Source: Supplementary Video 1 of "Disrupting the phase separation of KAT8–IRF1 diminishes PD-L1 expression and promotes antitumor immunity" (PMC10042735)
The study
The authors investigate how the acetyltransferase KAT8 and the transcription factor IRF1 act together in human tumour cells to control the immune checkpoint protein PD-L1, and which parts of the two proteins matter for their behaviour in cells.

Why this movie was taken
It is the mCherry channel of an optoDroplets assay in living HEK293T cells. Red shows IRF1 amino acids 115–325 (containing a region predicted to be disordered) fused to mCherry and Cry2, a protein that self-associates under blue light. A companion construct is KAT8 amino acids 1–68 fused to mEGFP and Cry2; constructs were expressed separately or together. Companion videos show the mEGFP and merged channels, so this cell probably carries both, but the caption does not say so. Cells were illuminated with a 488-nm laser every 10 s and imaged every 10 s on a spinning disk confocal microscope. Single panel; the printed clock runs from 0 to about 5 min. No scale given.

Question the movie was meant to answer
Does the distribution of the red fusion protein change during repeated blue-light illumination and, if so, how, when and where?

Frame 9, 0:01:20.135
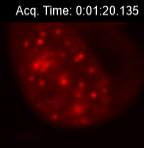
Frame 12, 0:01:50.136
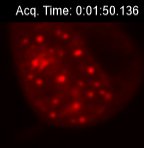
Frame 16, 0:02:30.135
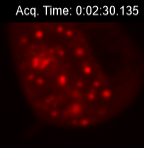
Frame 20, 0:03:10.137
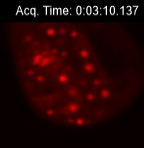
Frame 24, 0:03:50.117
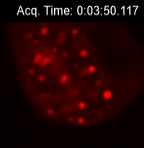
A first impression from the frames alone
The central droplet may have had the same unfused companion almost from the start. A dim lobe or haze already sits beside the central droplet around 50–100 s. The body is then oval near 110 s, elongated at 140–160 s, round around 180–210 s, oval again at 230–240 s and two-lobed at 290–300 s. The notes treat these as successive encounters. One persistent partner, tumbling in and out of the image plane, would explain the recurrence more simply. That would be contact lasting minutes without coalescence. Continuity of the partner between frames is an inference.

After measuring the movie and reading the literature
One droplet repeatedly looks double, then round again
In one droplet of one nucleus, a round light-induced protein spot became oval or two-lobed three times, with less added light than a newly arrived droplet should bring in the two stronger episodes, but a single image plane cannot tell whether two unfused droplets stayed in contact.

The question is whether the brightest central droplet carried one unfused partner almost from the start. The decisive test, following it in three dimensions, cannot be run: there is one image plane every 10 s, one cell, one such droplet.

The shape changes are seen. The droplet is elongated or two-lobed in frames 15-17, 24-25 and 28-31 (aspect ratio up to 1.40, 1.31, 1.65) and round between. Both colours agree, and the last episode has no clipped red pixels. The middle episode is moderate against other droplets.

The early start fails. The haze at 50-100 s is a separate faint satellite on the upper side; it is still fitted there when the bright lobe appears on the opposite side. The oval at 110 s is hardly present in green.

Did droplets arrive? In 14 of 14 comparisons between round and elongated frames, red light rose less than an added droplet predicts, and the same measurement does detect a real neighbour entering. These comparisons come from three episodes, and the middle one is uninformative. The result is not clean: light exceeded that of other droplets by 5-20% in the first and last episodes, and in frames 15-18 the lobe faded at constant distance as if leaving focus. The lobe returned on the same side in three of three episodes in red, which chance gives 4-15% of the time depending on how it is counted.

Material already present is therefore favoured, about 55%, with arrivals at about 30%. Free tumbling fits poorly: the spot is round in 8 of 17 frames, and simulations reproduce the record in at most about 5% of runs. A partner rocking in depth and a single body that stretches and rounds up remain equally possible.

General failure to fuse is not supported. One neighbouring pair became a single main body between frames 12 and 13, although later frames of it are sometimes fitted better by two close bodies. Another doublet is repeatedly resolved.

The paper shows this assay only to 30 s and describes fusion only for full-length proteins. The nearest opened work shows droplets that adhere without completing fusion in 200 s.

Verdict: recurrent doubling seen in one droplet; partner from 50 s rejected; material already present favoured; unfused contact untested.

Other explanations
1. Successive droplets arriving from out of plane (about 30%). For: fading at constant separation in frames 15-18; flux excess of 5-20%; green +24% at 28 to 31. Against: 14 of 14 red changes below the arrival prediction; primary drops when the lobe appears (265 to 166, frames 14-15; partly fit-dependent). An arrival would need a matching defocus of the primary each time, which is not excluded.

2. Focus change or motion blur as sole cause (about 10%). For: other droplets vary by up to 0.65-1.39 in flux over these intervals and residual steps have median 1 px per 10 s. Against: no isolated neighbour exceeds AR 1.3 in frames 15 and 30; at frame 31 one small one does (1.49); the two channels share the axis.

3. Saturation creating the shape (<5%): frames 28-31 red unsaturated, still two-lobed.

4. The early satellite is the partner (<5%): opposite side, both fitted together.

5. General arrest of coalescence in these condensates (<10%). Against: 1 pair of 3 followed (pair A at (54,79)) went from 161+100, 3 px apart at frame 12, to one main body (209 with 11) at frame 13. Counter to a clean fusion reading: pair A later fits two bodies 2.0-2.7 px apart in red (frames 14-19) and 2.0-2.3 px in green at frames 17 and 19, when the spot was also broad and dim, so defocus and incomplete fusion are not separated. For: pair B (top, frames 24-31) is repeatedly resolved at about 4-6 px.

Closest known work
Nearest opened: PMC8988007: reconstituted shelterin droplets adhere and change shape but do not finish fusion in 200 s; telomeres in cells rarely coalesce because of tethering and subdiffusion. Same: minute-scale contact without rounding. Differs: different proteins, in vitro, clearly resolved. What would be new here is only a recurrent round/two-lobed appearance of one Cry2-driven KAT8/IRF1-IDR droplet in a living nucleus, unproved as contact.

PMC8613291 (opened): simulated metastable two-droplet state due to chromatin; model of nucleoli.

PMC12254321 (opened): light-induced nuclear Corelets, slow growth and subdiffusion; no recurrent doublet in the passages read.

PMC11788481 (opened): simulated kinetic arrest of merger.

PMC13604679 (opened): optoDroplets in HEK293T; no pair-level fusion in the passages read.

PMC11920827 (not opened, abstract only): condensates contact and release at the nuclear membrane.

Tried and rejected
Free-separation fits in a small window locked onto the satellite or background in round frames; replaced by a model with its own satellite term and fixed width. Green as an unsaturated check failed: it clips more than red; the merged movie is scaled brighter still. Fitted amplitudes alone are partly degenerate below 3 px, so aperture flux with injected bodies was used. My earlier statement that tumblers reproduce the record in under 0.5% of runs did not survive a change of cut-off and length (up to 4.7%) and is withdrawn. My earlier statement that pair A showed no doublet in green after merging is withdrawn: fits at frames 17 and 19 prefer two bodies. The +39% injection figure is +39% before correcting for the decline of other droplets (prediction 1.33 after it). Spot width does not discriminate a stacked pair from one droplet.

